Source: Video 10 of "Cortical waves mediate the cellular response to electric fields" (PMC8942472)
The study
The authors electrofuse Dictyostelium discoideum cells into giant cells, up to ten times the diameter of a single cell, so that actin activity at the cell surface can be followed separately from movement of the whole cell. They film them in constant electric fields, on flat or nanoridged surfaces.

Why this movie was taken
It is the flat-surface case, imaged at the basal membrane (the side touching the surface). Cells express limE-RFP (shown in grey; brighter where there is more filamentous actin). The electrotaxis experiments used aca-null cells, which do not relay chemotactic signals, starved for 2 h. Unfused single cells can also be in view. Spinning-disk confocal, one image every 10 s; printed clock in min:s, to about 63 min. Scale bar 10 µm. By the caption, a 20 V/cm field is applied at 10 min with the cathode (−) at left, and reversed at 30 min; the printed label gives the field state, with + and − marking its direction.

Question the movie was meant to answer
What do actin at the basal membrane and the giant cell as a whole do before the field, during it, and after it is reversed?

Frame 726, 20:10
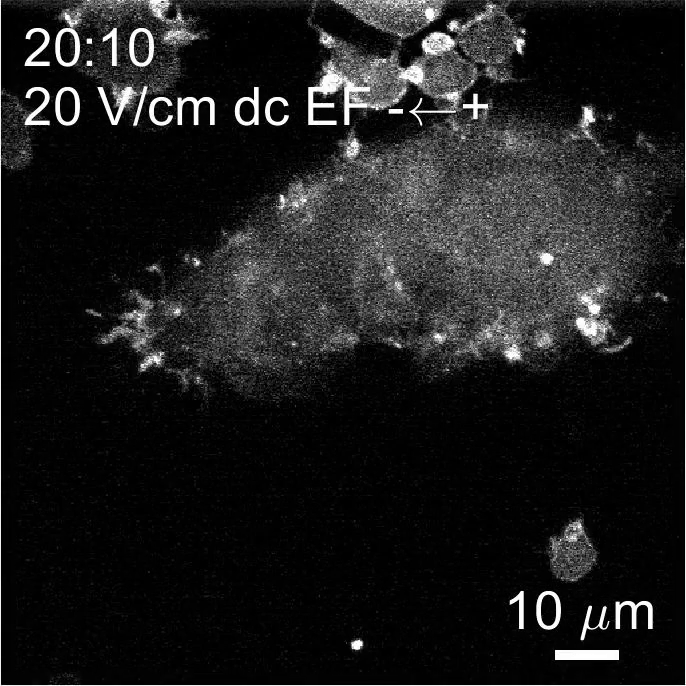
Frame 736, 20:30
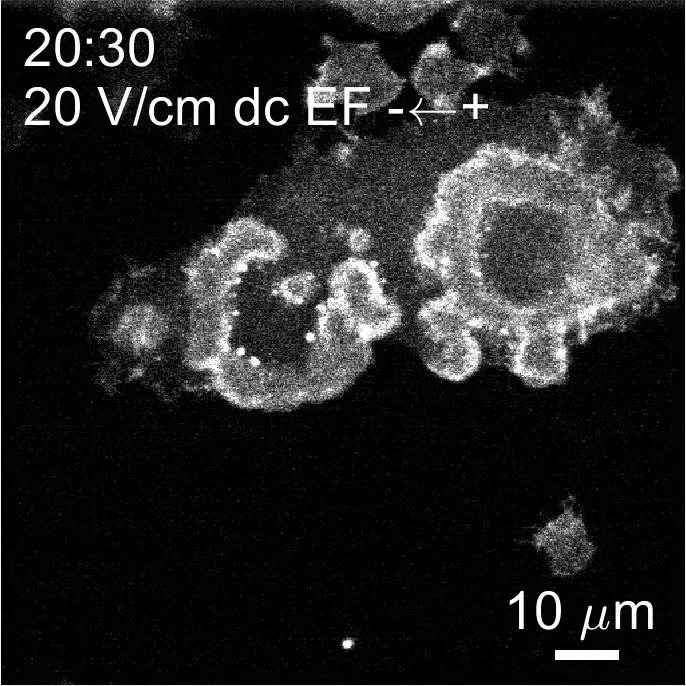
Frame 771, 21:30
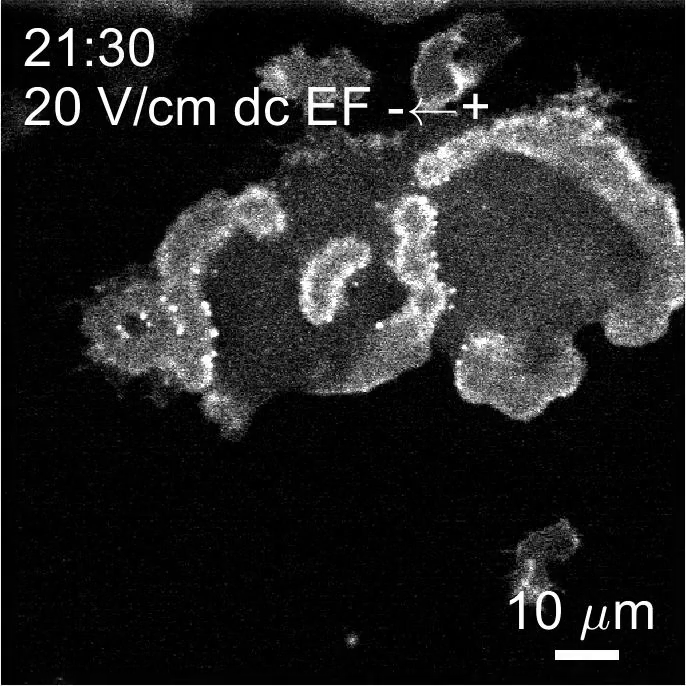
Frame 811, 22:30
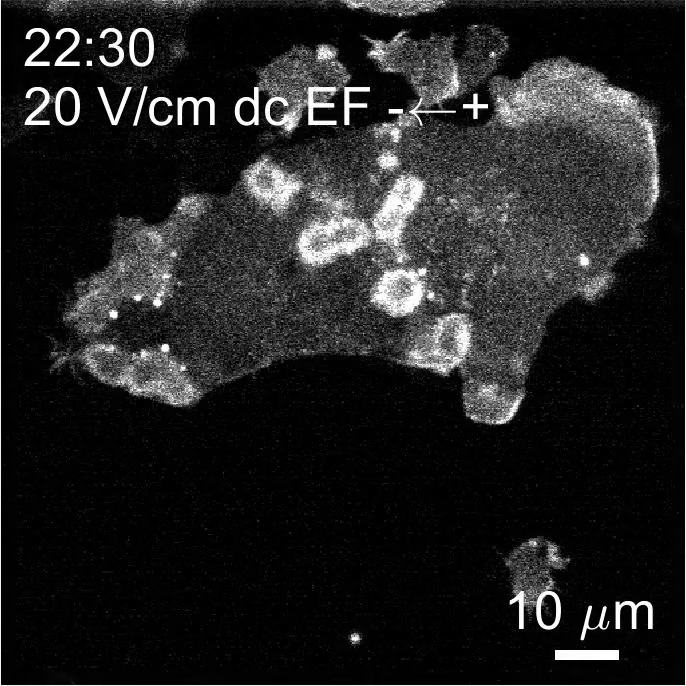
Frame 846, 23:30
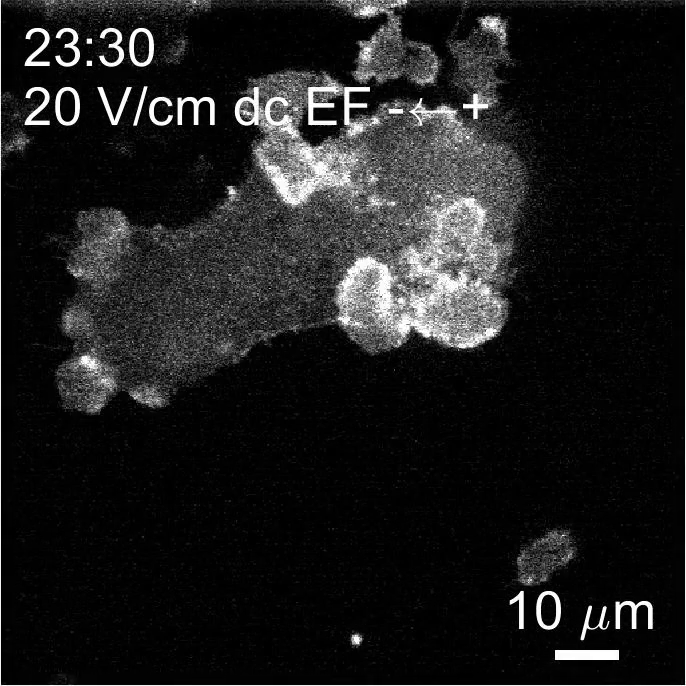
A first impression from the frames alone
Colliding waves leave long-lived closed rings and bands instead of simply annihilating. Seen: at 16:20 bands from both halves converge in an X at mid-cell, and elongated closed loops are still there at 18:10. At 21:30-22:30 the mid-cell band between two dim cores pinches into compact rings about 6-9 µm across that hardly travel. Each has a bright rim and an intermediate interior. Known: fronts in a simple excitable medium should extinguish soon after collision. Inference: the enclosed membrane may be a distinct active territory (probably PIP3-rich) bounded by actin walls, so collision traps a patch that shrinks or splits instead of dying at once. This is closer to bistable domain behaviour than pure excitability. Some rings could instead be macropinocytic cups.

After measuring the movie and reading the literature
Actin rings are probably ordinary broken-up wave bands
In one giant amoeba the closed actin rings in mid-cell are real, but most of them move like ordinary wave bands and at least three of five did not follow a visible collision; in the one clear head-on meeting most of the merged band vanished, although one tip survived.

What could not be tested comes first. This movie has no PIP3 channel, dye or z-stack, the dwell-time comparison was inconclusive, and there is one clear head-on event in one cell.

Actin waves on the underside of giant Dictyostelium cells are bands edged by actin. The first reader saw bands converge and leave closed loops, and proposed that collision traps a bistable patch.

The loops are real. Bands meet in an X at 15:30-16:30, and at 21:30-22:30 a mid-cell band pinches into rings about 7-10 µm long with bright rims and intermediate interiors. Two parts of the description do not hold. Of five rings followed for 40 s, four move at about 4.6-7.2 µm/min and one at only 1.7, against about 3.6-3.8 µm/min for intact bands; cell retraction was not subtracted. And in this second episode the bands move the same way with a gap between them, touching only near the lower edge. Two of five rings come from that stretch; three show no contact after 20:30. What happened before is hidden by defocus. Rings also form before the field and after its reversal.

In the one head-on event most of the fused band is gone some 50-95 s after contact. Three measurements go against plain extinction: at one level the fused band's walls stand still for about 80 s, the lower tip survives and lengthens for about 80 s, and the fusion zone stays on longer, 140 s against 60-90 s, although a control near the junction gave 150 s. A ring before the field was also nearly still for part of its life.

Focus drifts from 16:50 and is reset between 20:20 and 20:30, here and in the higher plane of Video 11, so lifetimes across that gap mean nothing. In the higher plane there is no cup above the central ring, a slight excess above three others, and no usable value for the fifth. Cups are therefore unlikely but not excluded.

The source paper draws closed bands that break up. Miao et al. report two-peak LimE bands with an intermediate middle, a punctate rear, spontaneous stopping, and annihilation on meeting in the same kind of cell; PMC2851664 reports fusion and splitting.

Ordinary wave fragments remain the best explanation, at about 80%. What may be new is one surviving tip. The cause of the rings, and PIP3 inside them, is inferred and not shown.

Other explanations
1) Collision traps a distinct bistable patch (the reader's). For: stalled walls at y=230, surviving tip, 140 s on-time. Against: most of the column dies; rings appear without visible collision and without a field; 4 of 5 travel. ~10%. Bistability for these waves is already proposed (PMC2907310).
2) Macropinocytic cups. Test: signal 6 µm above each ring relative to surroundings, f793-f817. Central ring 0.87-0.98, no cup seen. Left band 1.06-1.17, chain-top 1.13-1.29, lower 1.09-1.44: slightly raised, so an overlying cup is not excluded for 3 of 5 (thicker cytoplasm could also do this). Upper-left not interpretable (reference ring unsuitable near the cell edge). Shallower cups are untested. ~8%.
3) Fresh ignitions. Pinching from the band is seen frame by frame for the central and lower rings; small new spots do appear in the right half after f801. ~2%.
4) Focus: does not create the rings, but spoils lifetimes between 16:50 and 20:30.

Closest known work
Nearest: PMC6413885 (opened by passages). Same: electrofused giant Dictyostelium cells, two-peak LimE bands with intermediate middle, punctate rear, annihilation on meeting, spontaneous stopping. Differs: no electric field. Left as possibly new: the surviving, lengthening tip after fusion (one case).
PMC2851664 (opened by passages): waves fuse or split; two cortical states, a bistability-like view. Differs: cells recovering from latrunculin.
PMC7616836 (opened by passages): PIP3 domains ringed by actin that split, fuse and stall. Differs: macropinocytic cups.
PMC2907310 (opened, keyword search without match; abstract): bistable model.
PMC3199247 (abstract only).
Gerhardt et al. 2014, cited by the source, not found in my searches; PMC7183788 not available.

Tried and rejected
Single-threshold tracking merged rings and lost the central ring; replaced by wall edges and seeded watershed. Watershed values at f825-f829 are dropped: chain-top breaks up and upper-left and left-band regions merge or jump, so the printed net speeds (8.8, 6.6, 3.4 µm/min) are not used. Dwell-time comparison inconclusive. Radial profile off-centre at f777 and f837. My earlier statement that the pre-field ring 'stays' was too strong: it drifts slowly overall. My earlier statement that the plane above is flat held only for the central ring. Searches of the post-reversal and late sequences gave rings but no second clean head-on event I could measure.

